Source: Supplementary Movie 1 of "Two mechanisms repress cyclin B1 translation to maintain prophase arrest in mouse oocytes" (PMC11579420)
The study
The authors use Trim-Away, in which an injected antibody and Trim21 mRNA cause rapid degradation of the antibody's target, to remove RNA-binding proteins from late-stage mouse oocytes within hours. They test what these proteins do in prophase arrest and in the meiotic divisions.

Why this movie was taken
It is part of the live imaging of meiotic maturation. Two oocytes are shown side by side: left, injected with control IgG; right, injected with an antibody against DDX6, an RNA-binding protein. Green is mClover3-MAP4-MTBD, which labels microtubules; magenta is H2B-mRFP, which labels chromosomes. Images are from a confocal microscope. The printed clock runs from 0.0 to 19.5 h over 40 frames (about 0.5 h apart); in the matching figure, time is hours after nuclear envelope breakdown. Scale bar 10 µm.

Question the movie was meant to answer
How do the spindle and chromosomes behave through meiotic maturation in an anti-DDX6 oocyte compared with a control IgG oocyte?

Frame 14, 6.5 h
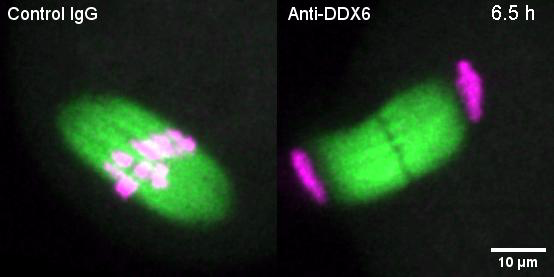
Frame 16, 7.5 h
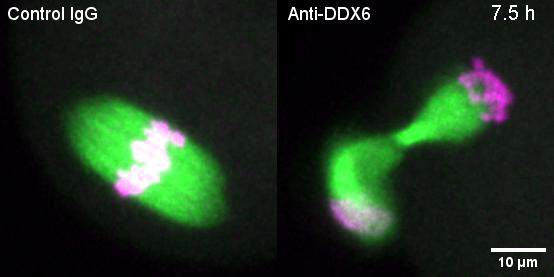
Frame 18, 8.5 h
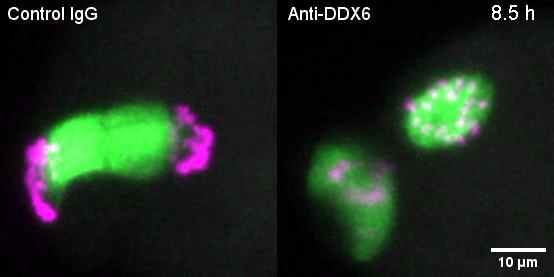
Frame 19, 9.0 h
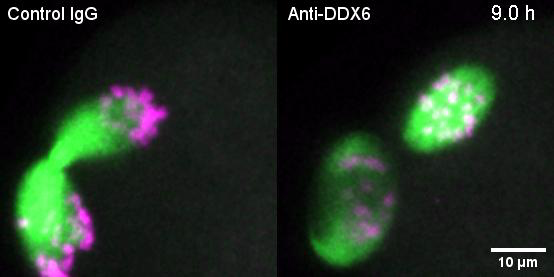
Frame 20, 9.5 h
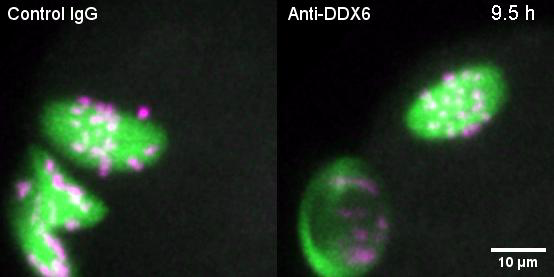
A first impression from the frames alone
Anaphase I is about 1.5 h earlier in the anti-DDX6 oocyte, and later steps keep that offset. Seen: homologues are apart at 6.5 h in the anti-DDX6 oocyte and at 8.0 h in the control. Bridge loss (8.0 against 9.5 h) and contraction of the egg-side array (8.5 against 10.0 h) keep the same lag, so the gap is set before anaphase and the later steps run at equal speed. Established: DDX6 represses mRNAs in other systems, and rising cyclin B and Cdk1 activity limits the length of meiosis I. Inference: DDX6 loss might release mRNAs that shorten prometaphase. Normal variation or an imprecise zero time could give the same offset from one cell per condition, although the second control mentioned in the notes also divided at 8.0 h.

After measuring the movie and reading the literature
DDX6-depleted egg divides early: the paper reports this
The one mouse oocyte stripped of the RNA-binding protein DDX6 separates its chromosomes about an hour and a half before its one control, and the authors already measured and reported this faster first division in 26 depleted and 24 control oocytes.

In this one pair, the oocyte lacking DDX6 divides first. Its chromosomes are in one group at 6.0 h and 28 µm apart at 6.5 h; the control's are in one group at 7.5 h and 14 µm apart at 8.0 h (frames). With half-hour sampling the offset is 1.5 h, possibly 1.0-2.0 h. Loss of the bridge and contraction of the egg-side array keep about the same lag, so anaphase and telophase run at similar speed within the sampling.

The wider claim of a constant offset fails. Chromosomes gather 4-4.5 h earlier in the depleted cell, anaphase comes 1.5 h earlier, and the second meiotic spindle forms 4-4.5 h earlier. I do not read the last gap as a DDX6 effect: the control in the second movie has such a spindle two hours after anaphase, so this control is slow or viewed end-on. The reader was right that the cells differ before anaphase, but an oocyte depleted of both PABPCs and DDX6 shows no early lead.

The main point is already in print. The paper states that meiosis I progresses more rapidly after acute loss of DDX6 and LSM14B, and plots time from envelope breakdown to chromosome separation in 26 depleted and 24 control oocytes, P below 0.05. I read the means as about 7.5 and 8.7 h, with wide overlap. This pair is typical, and Fig. 7a shows it with these times. Those larger numbers, not the movie, are the answer to chance variation.

The cause is untested. I found no rescue or cyclin B1 knockdown scored for time to anaphase; the rescue in Fig. 1i,j scores entry into meiosis. The reader's idea of released mRNAs is reasonable: depleted oocytes held in prophase contain abundant cyclin B1 and translate about 2.4 times more of its mRNA. The step from early cyclin B1 to early anaphase is inference. A confound remains: controls resumed after dbcAMP removal, depleted cells in its presence.

In other work, Lsm14b knockout does the opposite, delaying anaphase I by 3-5 h; the source authors suggest that knockout also disturbs early egg growth. Acute 4E-T loss breaks arrest, with polar bodies at a control-like rate. What stays open is the cause, and where in meiosis I the time is saved. The hint that it is gained in the first two hours rests on 1 of 2 oocytes lacking DDX6.

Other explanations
1. Different release from arrest. Controls resumed after dbcAMP withdrawal, depleted oocytes with dbcAMP present. For: the groups differ in more than DDX6. Against: continued dbcAMP would be expected to oppose maturation (inference). About 15% as main cause.
2. Ordinary cell-to-cell variation in this pair. For: SD is about 2 h and ranges overlap; the two controls themselves differ by about 2 h in chromosome gathering and 4 h or more in meiosis II spindle formation. Against: the group difference is significant. About 10% as the whole explanation; it surely affects the exact 1.5 h.
3. Zero-time error. Envelope breakdown was scored in DIC (Methods) and frames are 0.5 h apart. For: the depleted cell is already long at 0.5 h. Against: frame 1 looks alike in both, and an error of one interval is at most about 0.5 h. About 5% alone; may contribute.
4. Weakened spindle checkpoint. For: would shorten meiosis I. Against: misalignment at anaphase is not raised (Supplementary Fig. 7a). Checkpoint strength was not tested. About 10%.

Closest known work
Nearest: PMC11579420 (source, opened): same cells, same measure, same conclusion, n=24 and 26. Nothing in the main claim is left as new.
PMC10288277 (opened, passages): Lsm14b knockout delays anaphase I and polar body emission by 3-5 h, with a weaker CCNB1 decline. Partner protein, opposite direction, lifelong knockout instead of acute loss.
PMC12394692 (opened, passages): 4E-T Trim-Away also breaks prophase arrest with dbcAMP present; about half of mouse oocytes extrude polar bodies within 9 h, a rate comparable to controls. Different protein; no faster mouse anaphase in the passages read.
PMC5658433 (opened, passages): timing of cyclin B1 and B2 translation in mouse oocytes; no DDX6 in what was read.
PMC10487953 (review, opened, passages): cites Polanski 1998, 'Cyclin synthesis controls the progression of meiotic maturation in mouse oocytes'; that paper was not opened.
PMC10425512 and PMC6416240: abstracts only.

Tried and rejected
That the offset stays constant: rejected for this pair, 4-4.5 h at chromosome gathering, 1.5 h at anaphase and telophase, 4-4.5 h at the meiosis II spindle. That the late growth is a DDX6 effect: not supported, because the Movie 2 control has a bipolar meiosis II spindle (ratio 3.0) by 10.0 h, so the Movie 1 control is slow or seen end-on. That a very long early spindle is specific to anti-DDX6: rejected, since the Movie 2 control reaches about 50 µm. That the early lead goes with DDX6 loss in general: not supported by the PABPC+DDX6 oocyte. Frozen frames as the cause of the jump: no frame-to-frame change is near zero in either half.
Corrected since my first draft: control chromosome gathering is 6.0-6.5 h, not 7.0 h, and the meiosis II lag is 4.0-4.5 h, not 3.5 h.

